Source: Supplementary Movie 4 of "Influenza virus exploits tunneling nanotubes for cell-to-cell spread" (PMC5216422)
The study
The authors use live confocal, expansion and electron microscopy to examine tunneling nanotubes (TNTs), long thin membranous extensions linking one cell to another, in cultured lung epithelial cells, and test whether influenza virus material can pass through them.

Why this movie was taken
It is part of the basic description of TNTs in living A549 cells (human lung epithelial line); no virus is mentioned for this movie. Cells are labelled with the membrane dye DiD, shown in red on black, and kept in a heated, CO2-controlled chamber on a confocal microscope. They are exposed to high laser power (the text gives more than 60% of the 561 nm laser). Single panel; each frame is a compressed Z-stack. Two cells lie one above the other, with part of a third at upper left; the thin strand between the two is a TNT. Timing is uncertain: the legend says a stack every 30 min for 7 h, but the matching figure legend describes events in seconds. No clock or scale bar is visible in the frames seen.

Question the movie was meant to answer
How do the cells and the connection between them behave over time under strong laser illumination?

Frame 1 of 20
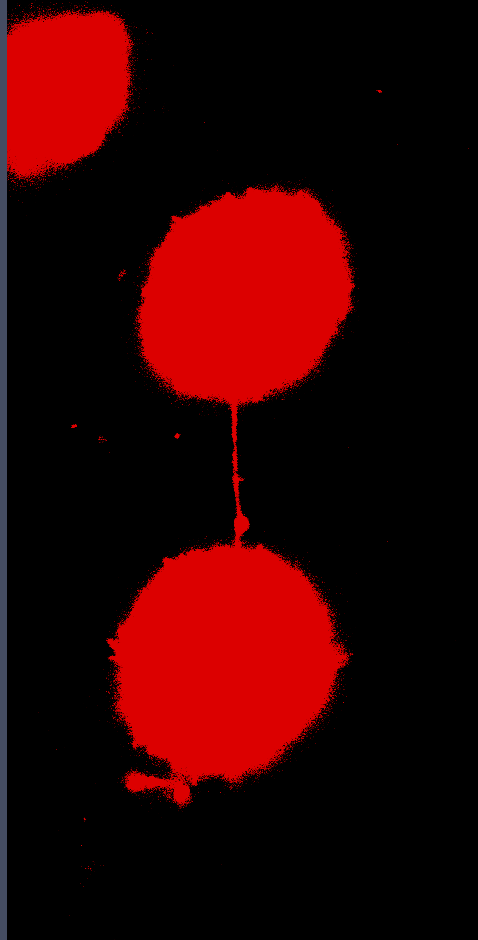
Two A549 lung epithelial cells are joined by a tunneling nanotube, a thin membrane tether spanning the gap between them. In other work, such tubes are typically supported by F-actin, held under tension and suspended above the substrate. They form when touching cells move apart or when one cell extends a protrusion to another, and open-ended ones can pass vesicles, organelles and cytoplasm. DiD sits in lipid bilayers, so it traces membrane but cannot show actin or prove that the two cytoplasms are continuous. Strong illumination will test this fragile link: excited dye can generate reactive oxygen that damages lipids and the cytoskeleton, so the tube, the cell surfaces or both may respond.

At the start the connection is intact. The tube runs nearly straight from one cell to the other, as expected of a taut tether, with a small side bump and a rounded swelling close to one cell. That swelling is probably cargo or pooled membrane; a single frame cannot say whether it moves. The cells look compact and rounded, though saturated signal hides their interiors and exaggerates the tube's width. The swelling-side cell also bears short surface projections and a bent, lobed extension on its far side, which could be a protrusion, a retraction remnant or early blebbing. A third cell nearby shows no visible link to the pair.

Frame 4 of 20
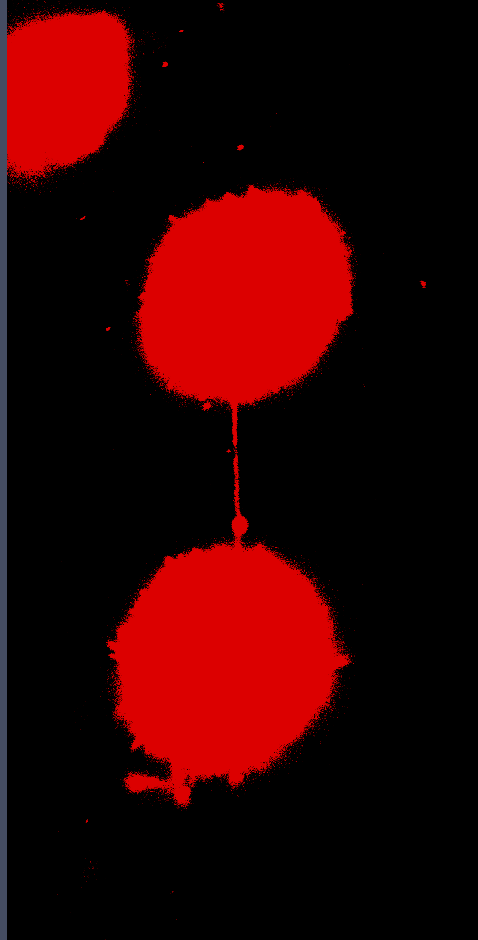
The tether and both cells hold steady through this first stretch of illumination, so any light damage so far is too small to break the tube or make the cells bleb widely. The tube stays straight and anchored at the same two points, which fits a link still under tension. Its rounded swelling also stays beside the same cell, so there is no sign of cargo travelling along the tube; pooled membrane or stalled cargo both remain possible.

The small side bump noted earlier is gone by the next frame and did not visibly travel along the tube. It may have been a passing particle, since free DiD-labelled specks change position from frame to frame, or a brief membrane irregularity. The swelling-side cell's bent extension persists, and a small knob beside it becomes slightly clearer, perhaps a minor surface protrusion.

Such fixed outlines would be surprising for living A549 cells over 1.5 hours, so a spacing of seconds seems more likely.

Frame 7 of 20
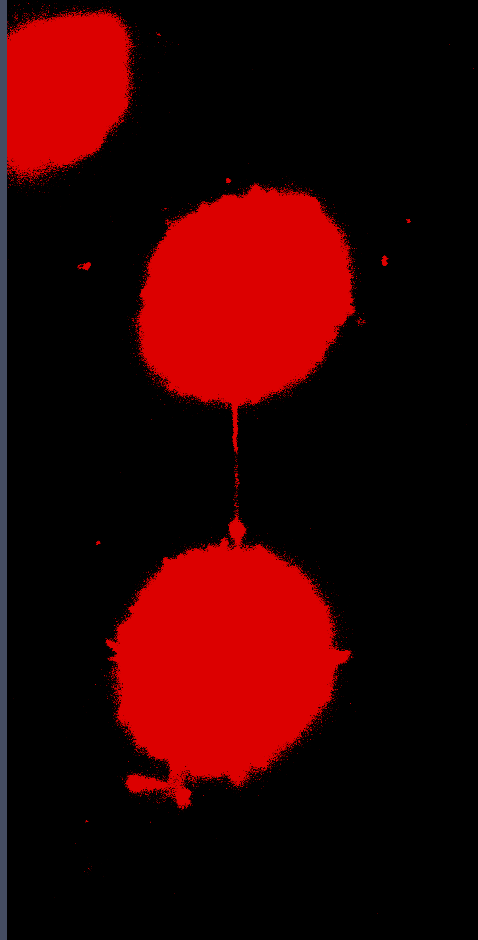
The tether is losing dye signal along the stretch leading to the swelling, the first progressive change in the link. The loss opens first at one site about a third of the way along from the other cell, where the tube already carried only about half the signal of its neighbouring stretches at the start. From there the swelling-side stretch fades from a nearly solid strand to a broken trail of specks, while the third nearest the other cell stays solid. The tube is probably thinning there, with less membrane per unit length, as expected if light damage weakens its actin core or if lipid drains toward one end. Bleaching could contribute, and a thin spot would drop below detection first, but bleaching would be hidden in the saturated cell bodies. Local tilt out of the stack is also possible.

The swelling settles slightly toward its nearby cell and changes from round to diamond-shaped as its neck shortens, which hints at membrane being drawn into that cell. The tube remains straight, so the gaps need not mean rupture: a severed taut tether would usually recoil. Both cell bodies keep their outlines, without widespread blebbing.

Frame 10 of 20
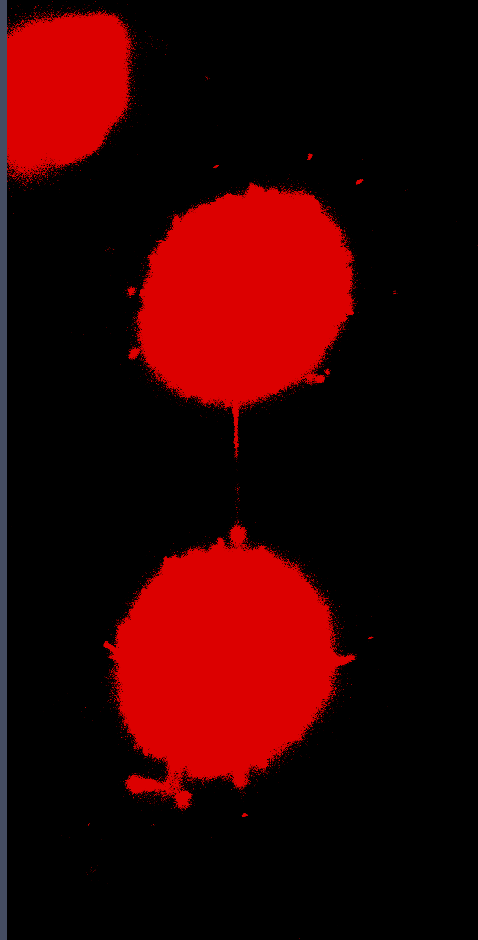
The tether is failing in its middle: dye signal there drops below detection, leaving a dark gap between the solid stretch on one cell and a faint row of specks leading to the swelling. The fading is not a smooth decline. The speck row brightens briefly in the frame after the last note and then loses more than half its signal in the next, so part of the change is probably reversible, such as the tube tilting or membrane shifting along it, and irreversible bleaching alone does not explain it. The solid stretch neither shortens nor curls, and the specks stay in line with it, so a very thin thread may still bridge the gap.

The swelling moves closer to its nearby cell while both cell bodies hold still. Since the start, this has lengthened the thinning stretch by only about a sixth, far too little for stretching alone to remove nearly all its signal. Membrane or cargo being drawn toward that cell still fits. The swelling is round again, with a neck too short to judge, and a small surface projection now stands beside it. On that cell's far side, the small knob becomes rounder and more distinct, possibly an early bleb. Free specks briefly multiply and then thin out, consistent with drifting particles rather than sustained shedding.

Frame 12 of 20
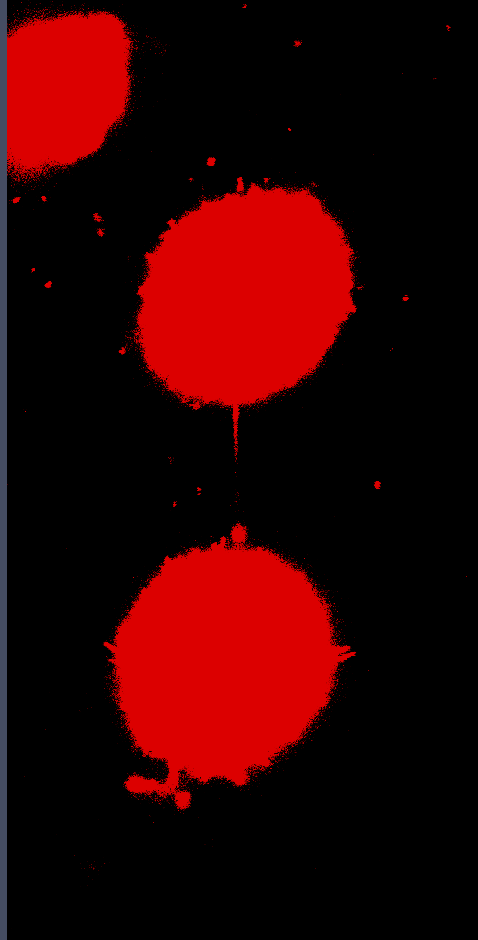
The tether's failure spreads from the swelling-side stretch into the part that had stayed solid. The faint row of specks dwindles to a few isolated points, and the stretch rooted in the other cell, though still as long and straight, now tapers to a point: the half farthest from its cell loses about 40% of its signal while its root stays thick. That shape would suit membrane gathering toward the other cell's anchor as well as toward the swelling, so drainage need not run one way. A tube of uneven thickness bleaching below detection from its thin end would look similar. Without recoil or curling, a break is still unproven, although a tube stiffened by residual actin might also stay straight after being cut.

The swelling holds its position and roundness. Its cell now shows a forked pair of fine projections on one flank where one was evident before, probably filopodia or retraction fibres. Its far-side knob does not enlarge, which weakens the early-bleb reading. Free membrane specks become more numerous again, especially around the other cell, but they occupy new positions each frame. This fits drifting vesicles or debris, though some shedding from cells cannot be excluded. Both cell bodies keep their outlines, so the visible damage is still confined to the tube.

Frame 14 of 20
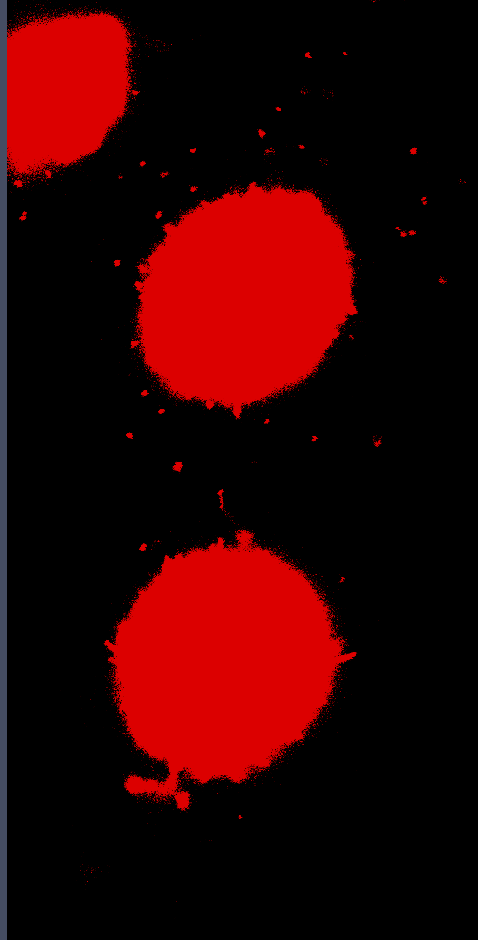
The tether breaks. It is still straight one frame earlier, then loses its span within a single frame interval, so slow thinning ends in abrupt mechanical failure. The cell that held the solid stretch keeps only a short conical stub, consistent with recoil into its surface. The swelling-side cell carries a slack, bent remnant with a denser free end, as expected once tension is lost.

A faint thread joins that dense end to the swelling. The dense end carries about five times the signal that the whole speck row showed one frame earlier, so it more likely came from the solid stretch, torn off near its root in the other cell. If so, a thin thread still bridged the dark gap and the break came near the thicker end rather than at the faintest point. Membrane pooling after recoil remains possible, because very thin tube falls below detection and could reappear once bunched. Photodamage to actin or lipid is a plausible cause, but DiD cannot distinguish them.

The swelling drops closer to its cell and leans sideways, probably because the pull on it is released. Both cell bodies keep their outlines. More free specks surround the other cell, but their source is unclear. One of the two flank filaments has shrunk to a low stub while the other stays long.

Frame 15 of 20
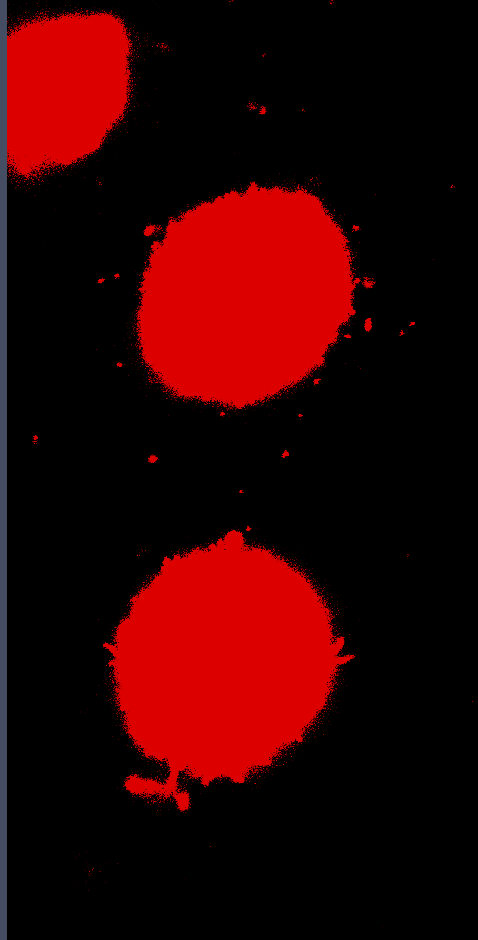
Both cells clear away what is left of the broken tether. Within one frame interval the bent remnant disappears and the other cell's conical stub sinks back into its outline. At the same time the swelling turns from a grainy bead into a solid mound on its own cell, no taller but broader, with its neck filled in. The remnant's membrane may therefore have been reeled into it, although a small focus change would also sharpen it. With no tension holding a thin tube out, membrane tension and the pull of the cortex would favour such resorption.

How the remnant was lost is less certain. It could also have broken into vesicles or swung out of the imaged stack. One small speck lies beside the mound, on the side away from where the remnant leaned, and another on the tube's former line; they may be fragments, but drifting specks look the same. A single frame cannot say whether the mound is merging with the cell surface, since one flank is blurred into a small projection next to it.

The swelling-side cell's flank projection is forked again, so two flexible filaments moving in and out of view fit best. The far-side extension persists, and neither cell body shows widespread blebbing after the break.

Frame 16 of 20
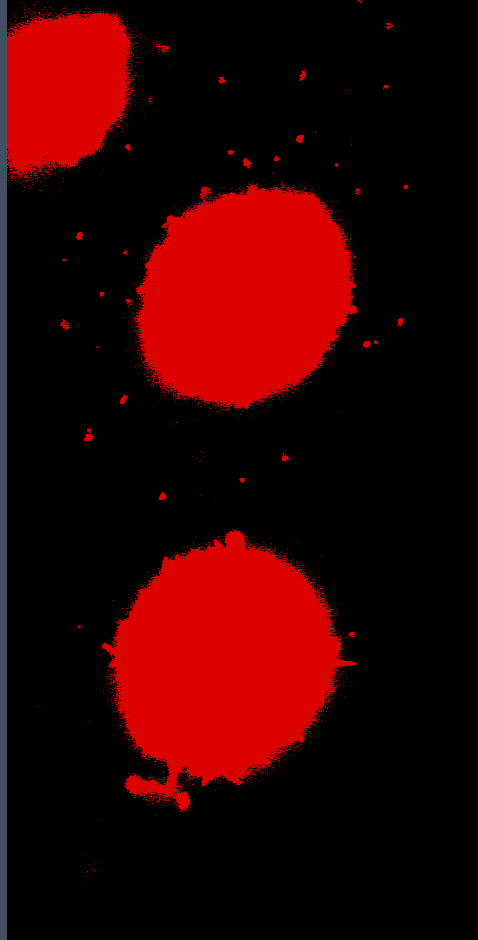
The two cells stay disconnected, and neither sends out a new tether across the gap. The former swelling remains at the old anchor point as a distinct knob, with the same height and nearly the same breadth as one frame earlier. Its outline now separates from the small projection beside it, so it reads as a bulb in its own right. Resorption has probably stalled after the thin remnant was cleared, leaving a bulb of membrane or cargo on a short or hidden neck.

Free DiD-labelled specks increase, mainly around the other cell. They lie on several sides, including far from the break, so fragments of the tube alone are an unlikely source. Drifting vesicles or debris still fit best, with light-induced shedding possible but not shown. The swelling-side cell's flank projection is again a single strand beside a low stub, in keeping with flexible filaments. Both cell bodies and the far-side extension hold their outlines, so rupture has not led to visible general collapse or widespread blebbing.

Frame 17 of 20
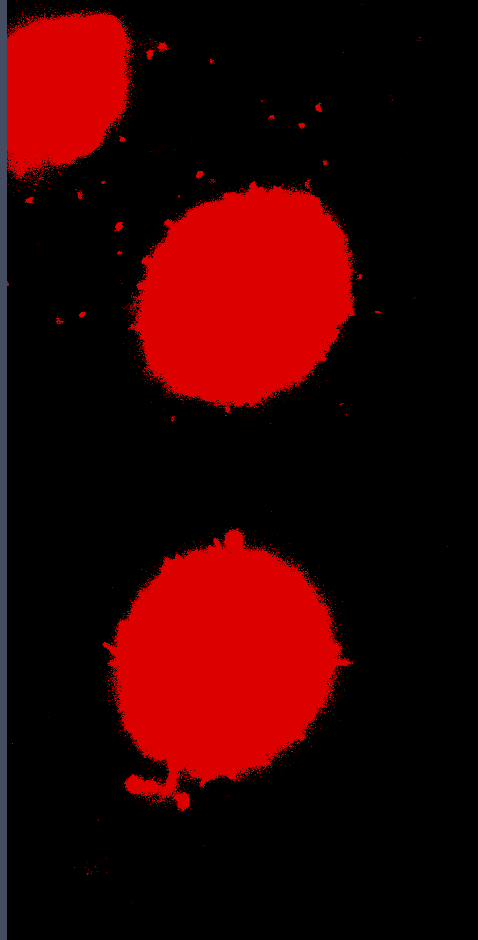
The pair stays disconnected, and the remaining changes are small. The swelling-side cell keeps its knob at the old anchor point, essentially unchanged in height and breadth. This steadiness supports stalled resorption, with membrane or cargo held in a bulb. Neither cell extends a new tether toward the other.

On the swelling-side cell's far side, the small knob once suspected of being an early bleb has sunk almost back into the outline. Slow shrinkage rather than growth argues against the start of general blebbing, and a minor surface protrusion being withdrawn fits better.

Most of the free DiD-labelled specks that lay in the gap are gone, and most of those left sit on the other cell's side toward the third cell. Such quick clearing and reshuffling suits vesicles or debris moving in the medium or out of the stack; tube fragments tethered to either cell should have stayed in place. The other cell loses one small bump from its surface, but a speck passing against it would look the same. The far-side extension and both cell outlines hold, so loss of the tube still brings no visible blebbing or collapse.

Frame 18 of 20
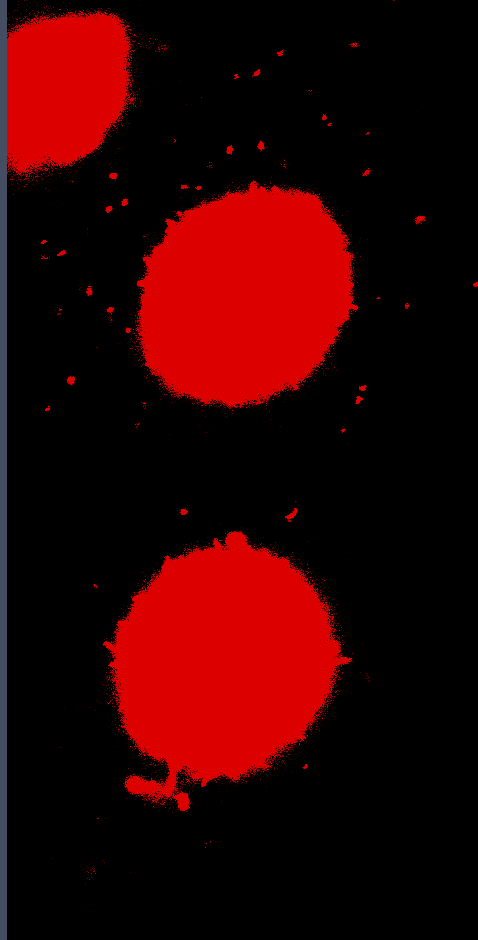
The pair stays disconnected, with no new tether and no regrowth from either old anchor point. The swelling-side cell still carries its knob, unchanged apart from slight differences in outline too small to interpret. Its persistence, frame after frame, is what favours stalled resorption over complete merging with the surface.

Free DiD-labelled specks rise again around the other cell, on several sides and in new positions, and two reappear in the gap, one of them elongated. Neither gap speck is visibly attached to a cell, so they are probably drifting vesicles or debris, not a new protrusion. Their repeated enrichment around this one cell keeps shedding from its surface possible, but no bud is seen detaching, and its outline does not shrink or bleb. The swelling-side cell's far-side extension is also unchanged, so damage visible in these outlines remains largely limited to the lost tube.

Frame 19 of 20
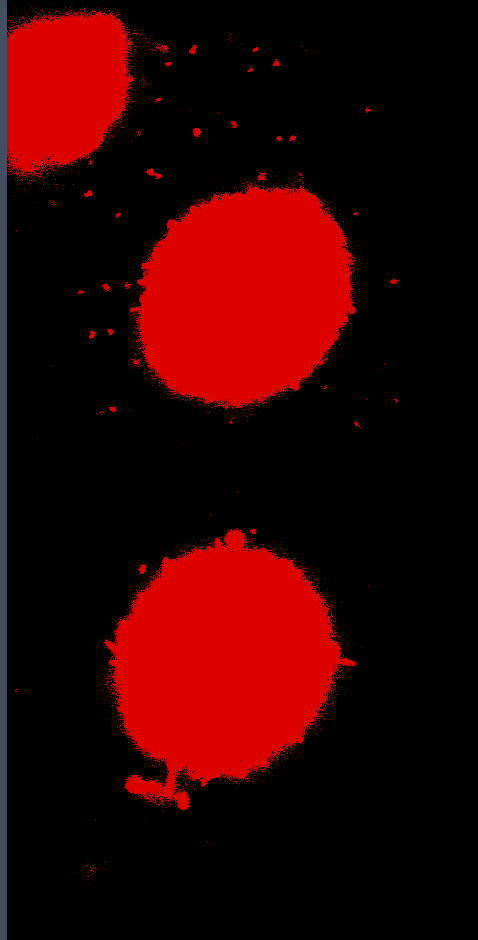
The two cells remain unconnected, and the swelling-side cell still holds its knob at the old anchor point, at the same height and breadth as before. It shows no sign of steady resorption, so a bulb of retained membrane or cargo on a short neck still fits best. A small speck now lies beside it, but nothing shows that it budded from the knob.

The two specks in the gap are gone, which confirms that they were not the start of a new tether. Around the other cell, the free DiD-labelled specks are again rearranged, with many now toward the third cell. Several lie in pairs or short rows, perhaps because one drifting vesicle was caught in successive slices of the stack. If so, speck number overstates vesicle number, and the earlier rises are weak evidence for shedding.

The swelling-side cell's flank filaments shift only slightly, and its far-side extension persists. All the cell bodies keep their outlines.

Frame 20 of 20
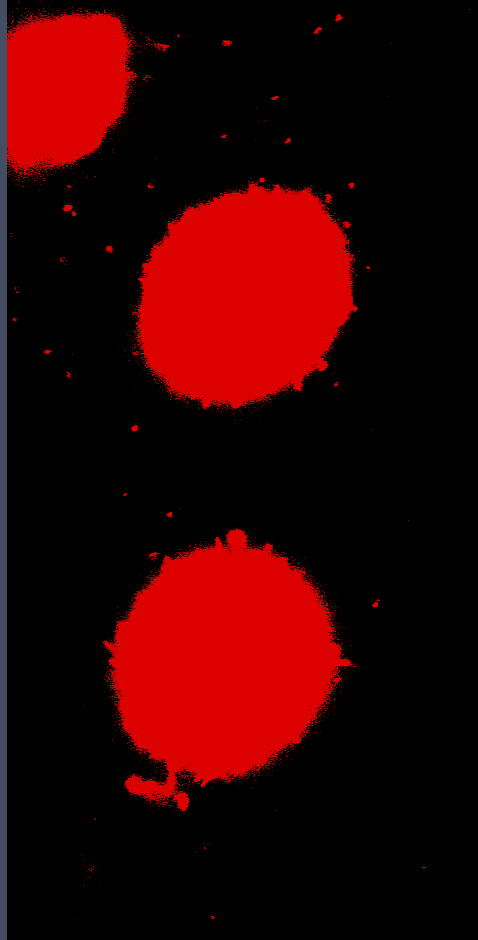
The two cells end the movie disconnected, six frames after the break, with neither extending a new tether. The swelling-side cell keeps its rounded knob at the old anchor point, so resorption of the tube was quick for the thin remnant but incomplete for this bulb of membrane or cargo. Its far-side extension and flank filaments also persist.

The other cell loses small bumps on the side toward the third cell and shows new ones on the opposite, lower flank. Free DiD-labelled specks have again moved to new positions, so these bumps are probably specks touching the surface, although tiny blebs cannot be excluded. Specks in the gap lie off the tube's former line and are unattached.

Overall, the thin tube failed while both cell outlines held, which fits its small volume and tension making it the weakest part. Without a dimly lit comparison, light remains a plausible but unproven cause, and saturated signal hides any damage inside the cells.

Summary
Two A549 cells begin joined by a tunneling nanotube, a thin membrane tether that in other work is usually actin-supported and under tension. DiD reports its membrane only. The tube looks straight and stable through about frame 4. Fading opens in frame 5 at a spot that was already thin, about a third of the way from the cell without the swelling. By frame 7 the stretch near the swelling has faded to specks, and by frame 10 a gap in signal separates it from the solid stretch, which itself tapers by frame 12. Meanwhile the swelling moves slightly toward its nearby cell, so membrane is probably draining that way, although bleaching could contribute. The tube stays straight until it breaks between frames 13 and 14, leaving a short stub and a slack remnant. By frame 15 both are gone, probably resorbed, though the remnant may have fragmented or left the stack. A knob persists at one anchor point, and no tether reforms by frame 20. Frames give order only: a stack every 30 min for 7 h would give 15, not 20. In two companion movies of DiD-labelled cells, whose legends give 10 and 30 min spacing, the brightest cell blebs and reshapes strongly between stacks; here the outlines overlap by about 97% from frame to frame, which suits seconds better.

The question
The movie answers this partly. It clearly shows the connection failing under strong illumination: intact in frame 1, thinning or fading in frames 5 to 13, broken in frame 14 and cleared by frame 15, with no replacement through frame 20. The cell bodies stay in place and keep their general outlines, without the blebbing seen in the companion movies, and without collapse or visible migration. The tube is therefore the most fragile visible part of this pair. The movie does not show that light caused the break, because there is no dimly lit control and only one tube. In the companion movies, whose legends mention no high laser power, thin connections also vanish within a few stacks, so loss of a tube is not by itself a sign of light damage. Other work does describe TNTs as sensitive to light and to mechanical stress (PMC7174938). The movie also cannot give rates, and saturated signal hides the cell interiors.

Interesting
First, the tube fades unevenly and may not break where it looks faintest. The swelling-side stretch loses signal first (frames 5 to 12), with a brief rebound in frame 8 that bleaching alone would not give, yet the dense free end in frame 14 looks like part of the solid stretch torn off near its root. I am fairly sure of the asymmetry, only moderately of the break site, and not of the cause. Faster imaging of actin with a second membrane marker, unsaturated and at several laser powers, would test it.

Second, the swelling outlasts the tube. It turns solid and broader as the remnant disappears (frame 15), perhaps by taking up its membrane, and then stays the same size through frame 20. It could hold an organelle or cargo that blocks resorption, or be pooled membrane. Its persistence is clear, its content unknown. Mitochondrial or lysosomal markers, or correlative electron microscopy, would identify it.

Third, free DiD specks are more numerous late (about 20 to 30 per frame from frame 16) than at the start (10 or fewer through frame 7), and gather mostly around the cell without the swelling. The rise begins before the break, so tube debris cannot be the only source. They could be shed vesicles, drifting debris or dye aggregates, and one vesicle caught in several slices may be counted more than once. I am fairly sure of the rise, unsure of the source. Cell-free dye controls, faster imaging and differently labelled neighbours would separate these.

